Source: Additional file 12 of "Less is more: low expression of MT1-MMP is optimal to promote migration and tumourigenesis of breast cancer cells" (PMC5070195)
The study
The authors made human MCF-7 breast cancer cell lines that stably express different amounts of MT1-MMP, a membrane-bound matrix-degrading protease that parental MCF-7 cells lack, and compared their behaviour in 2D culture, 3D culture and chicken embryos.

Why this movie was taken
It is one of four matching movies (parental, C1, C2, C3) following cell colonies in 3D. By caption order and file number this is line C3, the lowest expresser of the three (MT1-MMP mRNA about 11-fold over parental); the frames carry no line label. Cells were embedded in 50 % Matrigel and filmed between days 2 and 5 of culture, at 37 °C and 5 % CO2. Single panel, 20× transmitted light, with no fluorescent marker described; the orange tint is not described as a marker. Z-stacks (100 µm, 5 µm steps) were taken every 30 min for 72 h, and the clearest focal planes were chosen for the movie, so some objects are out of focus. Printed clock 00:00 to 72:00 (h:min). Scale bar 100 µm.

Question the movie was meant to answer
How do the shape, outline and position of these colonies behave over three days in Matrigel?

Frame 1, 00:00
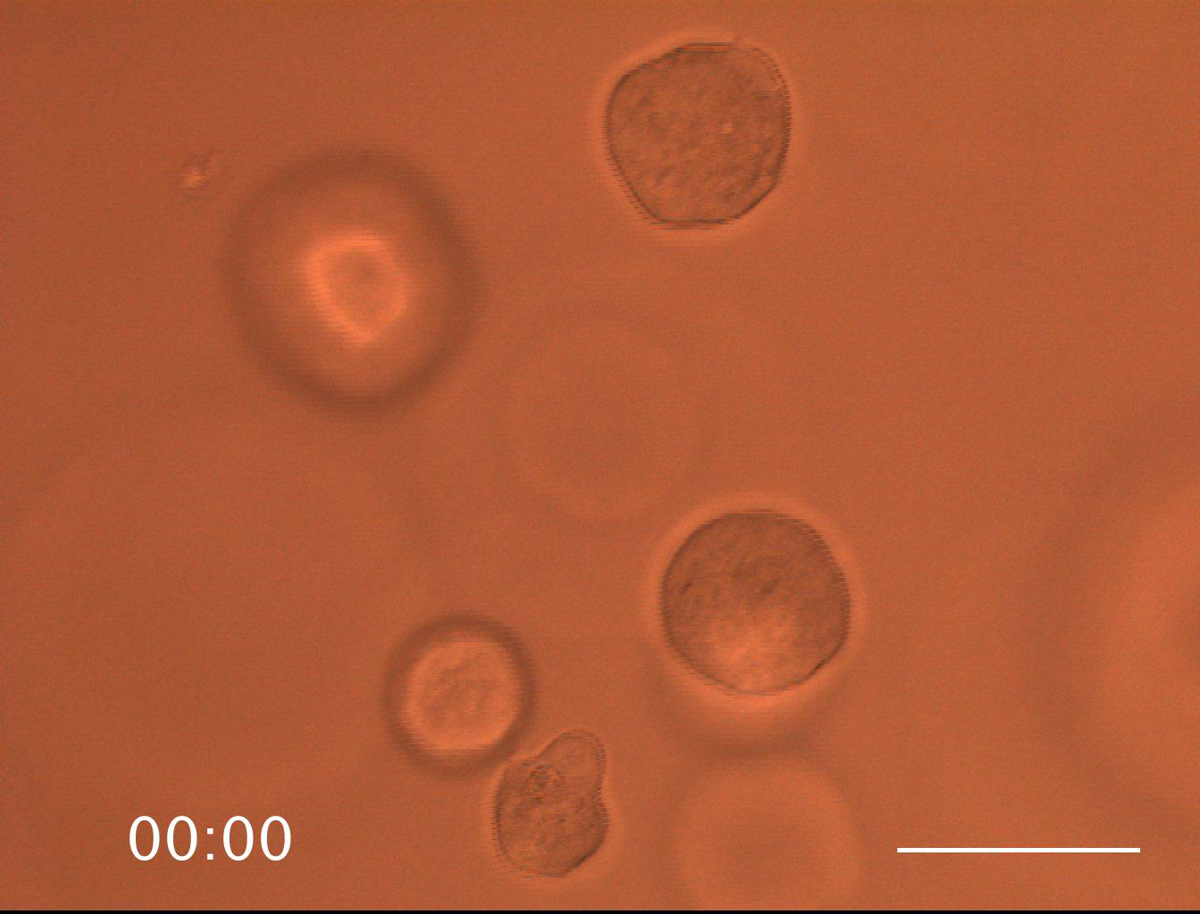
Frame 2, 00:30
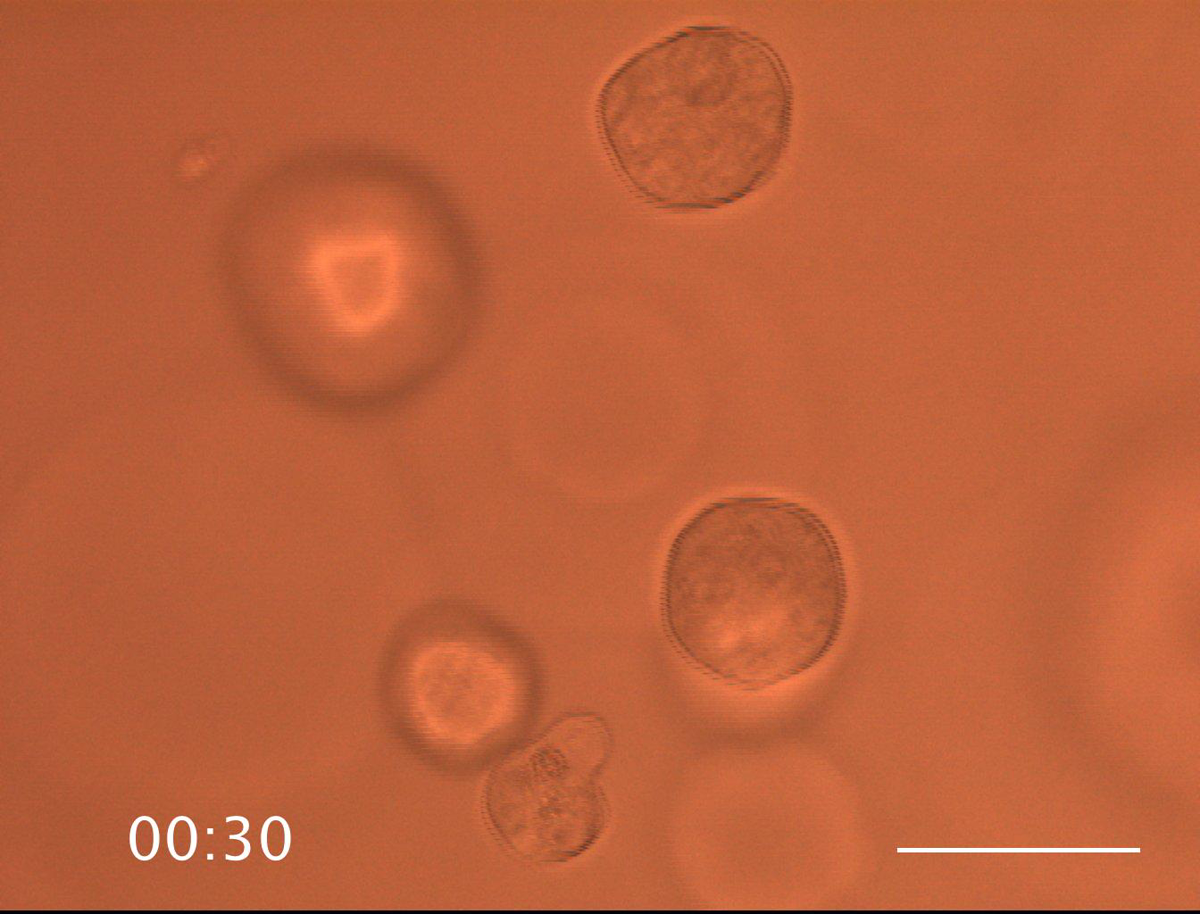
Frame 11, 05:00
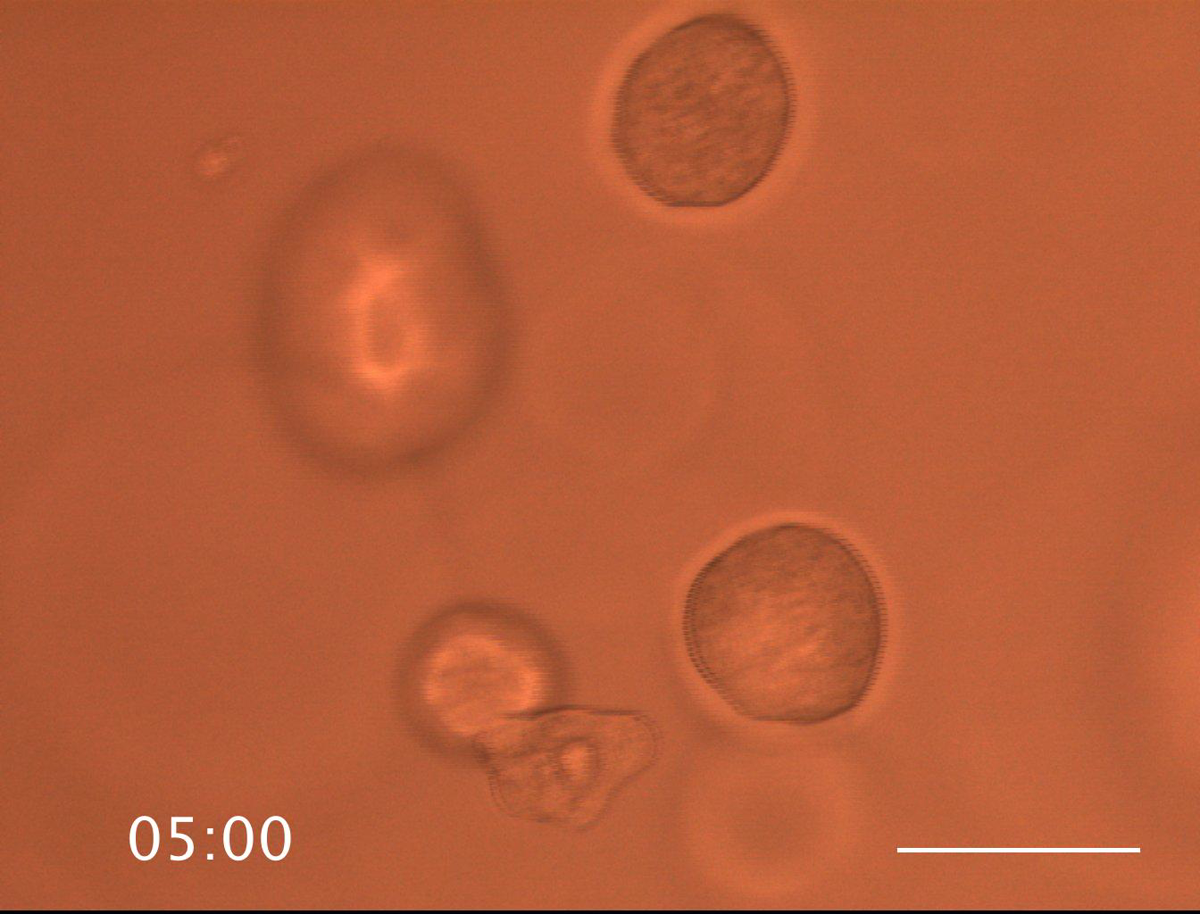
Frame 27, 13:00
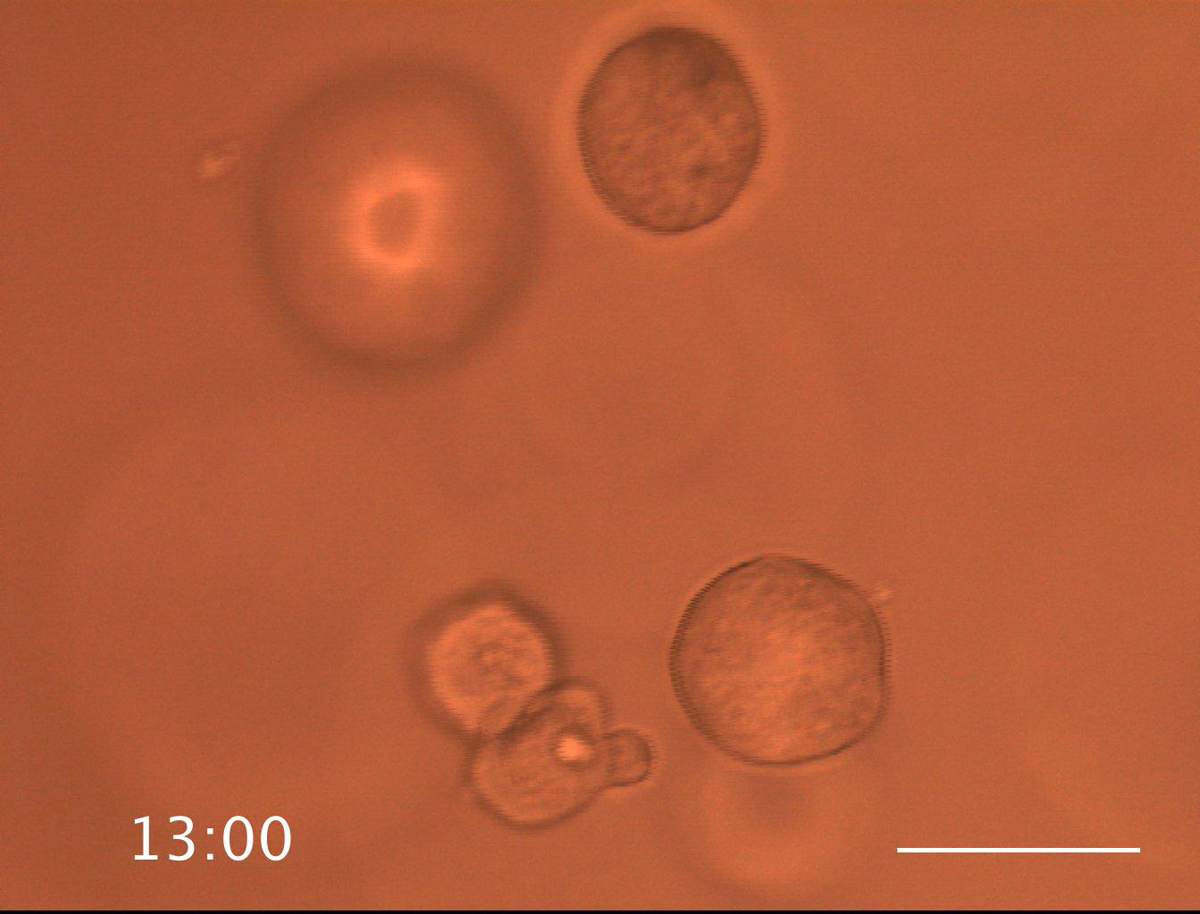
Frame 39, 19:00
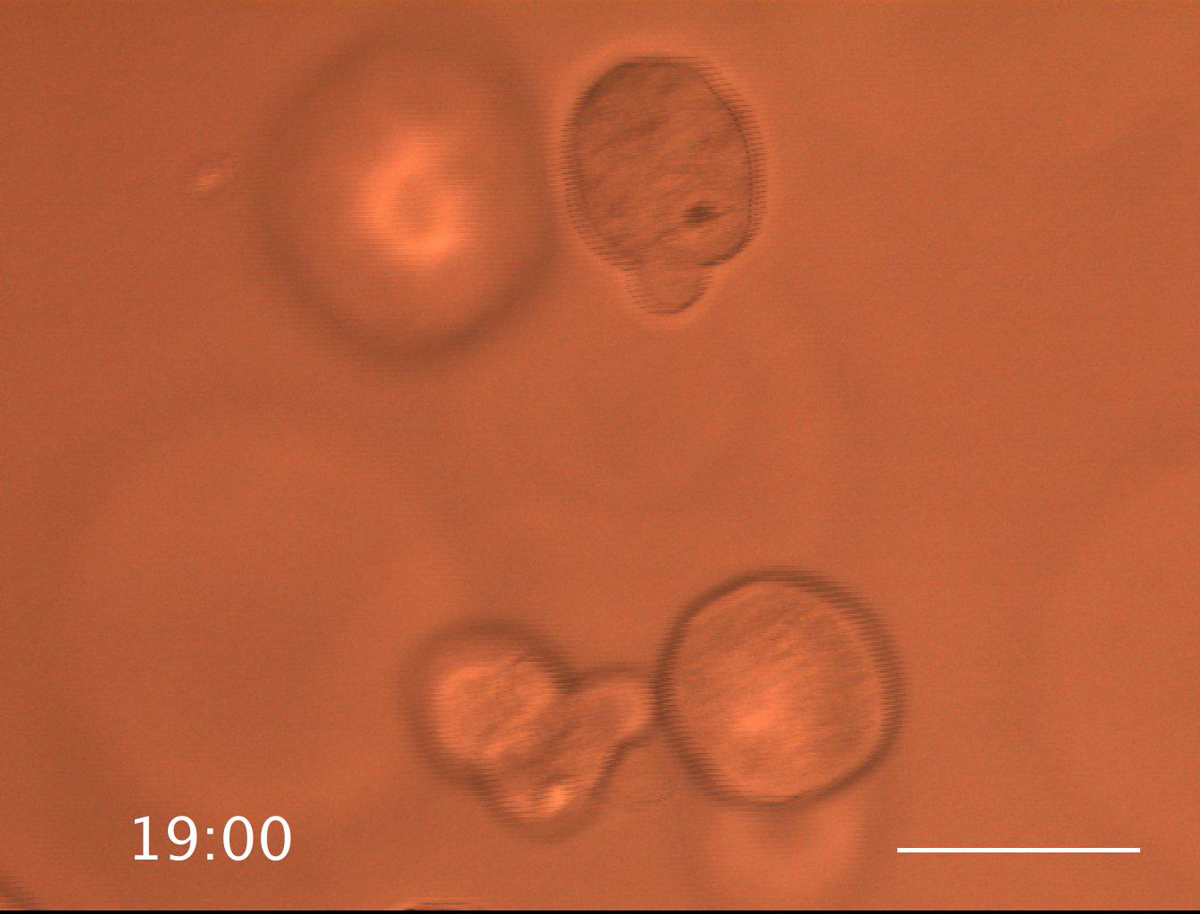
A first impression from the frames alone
Two neighbouring colonies pass each other in opposite directions, closest when the upper one first bulges. The notes follow these two colonies separately. Taken together, the blurred colony moves steadily one way and the upper colony the opposite way. By eye on the contact sheets, the line joining their centres swings through roughly 60 degrees. Their lateral centre distance falls from about 150 µm at 00:00 to about 100 µm near 19:00, then rises to about 175 µm by 36:00. The upper colony's first large bulge appears at 18:30 to 19:00, near closest approach, while the blurred colony's bright refracted core opens from a ring into a crescent (18:30). Inference: the colonies could be exerting opposing traction through shared gel or rotating about a common point. Straight independent paths, or shear between gel layers at different depths, would also give this geometry.

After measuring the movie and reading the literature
Two colonies drift past each other; link unproven
Two breast cancer cell colonies in a gel slide past each other in opposite directions over 36 hours; two separate straight drifts give much the same geometry, and this single pair, without depth or gel markers, cannot show whether they influence each other.

Decisive tests could not be run: no z-stacks, no beads, one field per line. What follows is one pair in one movie, and its cause is untested.

In this low-MT1-MMP MCF-7 movie the sharp upper colony and the blurred colony beside it do pass each other. Lateral distance falls from 157 µm to 101 µm at 20:00 and reaches 175 µm at 36:00; the joining line swings about 69 degrees and net displacements are opposed (cosine -0.92). The first reader's geometry holds, with corrections. For about six hours the blurred colony goes down and the upper one up; then both reverse. The first bulge starts about 17:00 and points across the line to the neighbour. It is one of at least four bulging episodes, the rest with the neighbour distant or gone. The crescent core is not specific. Contact cannot be shown, because depth is unknown.

Independent drift is my best guess. Two separate straight lines give 158 to 123 to 154 µm and a 77-degree swing. Nine of 18 within-field pairs are strongly opposed, against 32 % of 69 pairs from different movies. Parental colonies travel, meet and merge, so such travel does not need MT1-MMP.

Several results go against that guess. None of 22 surrogate pairs with the same starting offset swung 69 degrees, and only three came within 101 µm, although these two colonies are among the fastest. This pair has the lowest detrended step correlation of 18 (-0.31), below all 17 circular shifts at 2 h steps, and 4 % of cross-movie pairs are as low. Adding 30 % opposite coupling to unconnected tracks gives -0.21 to -0.64, so partial coupling remains possible.

Against coupling, the detrended signal disappears from frame 14 onward, leaving it resting largely on one early reversal in a pair chosen afterwards, and full coupling would give -0.71 to -0.91. Layered gel shear is also open: a speck drifted down about 16 µm, with the upper colony and against the blurred one, a fifth of the upper colony's travel.

The paper's Fig. S3a shows stills of this field and marks protrusions and 'migratory behavior'; Figs 9 and 14 concern protrusions. I found no tracks or pairwise motion. The nearest opened paper, PMC4366230, describes aggregates in Matrigel that travel, probe randomly and fuse, with MCF-7 listed as non-coalescing. What is left as new is one opposite-passing pair. Original stacks, beads at several depths and many shuffled pairs would decide it.

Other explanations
A. Mechanical coupling through gel (opposing traction or turning), about 17 %. FOR: step correlation about -0.5 raw and -0.31 detrended over frames 1-73, below all circular shifts (0 of 17 at 2 h steps); both reverse at frames 11 and 13; 0 of 22 surrogates match the swing. AGAINST: detrended signal vanishes from frame 14 (-0.05 to +0.24) and is not significant in frames 1-39, so it rests largely on one early reversal; full 100 % coupling would give -0.71 to -0.91, not seen; pair chosen after the fact; mechanism untested.
B. Layered gel shear or settling, about 13 %. FOR: the one debris speck moved about (+9,+16) µm over frames 1-73, with the upper colony and against the blurred one; the lower right colony also went down. AGAINST: that is about a fifth of the upper colony's travel; one speck cannot map shear.
C. Avoidance on contact, about 4 %. FOR: the upper colony drifted left until about frame 37, then right. AGAINST: contact not shown, 1 event; elsewhere colonies touch and merge (parental; lower cluster of this movie, supplied sheets).
D. Stage drift or focus-plane artefact, about 1 %: drift would move both alike; focus-switch steps are small.

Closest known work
Nearest: PMC4366230 (opened, passages): aggregates in Matrigel translocate, extend randomly directed probe cells, and in coalescing lines are pulled together by cellular cables. Same: whole-aggregate travel with random protrusions. Differs: the interaction described is attraction and fusion, not opposite passing; MCF-7 is listed as probing but NOT coalescing. Left as new: only one opposite-passing pair, with unexplained near-simultaneous reversal.
PMC3972096 (opened, passages): MCF10A structures pull and align collagen, little alignment in 50 % Matrigel; no paired colony motion in those passages.
PMC7192581 (abstract only): spheroid contractile forces in collagen.
PMC4058079 (abstract only): Eph-driven repulsion of prostate cancer cells, including spheroid dispersal.
PMC5070195 (source, opened): see above.

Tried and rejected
The first tracker of the blurred colony collapsed onto its bright core and was replaced by an outer-halo fit (a check crashed). Two speck trackers drifted off and were discarded; a narrower template held at 0.81-0.98. Faint ghost-ring track dropped. The comb index was insensitive to combing visible by eye, so nothing rests on it. A check crashed, rerun as 38. Step correlation does not detect plain convergence: the parental pair that meets and merges scored -0.06 raw and +0.62 detrended, so a null there would not exclude attraction; it does respond to injected opposite coupling. Stage drift and focus-plane parallax rejected. Searches for coupled or rotating neighbour spheroids found no match.

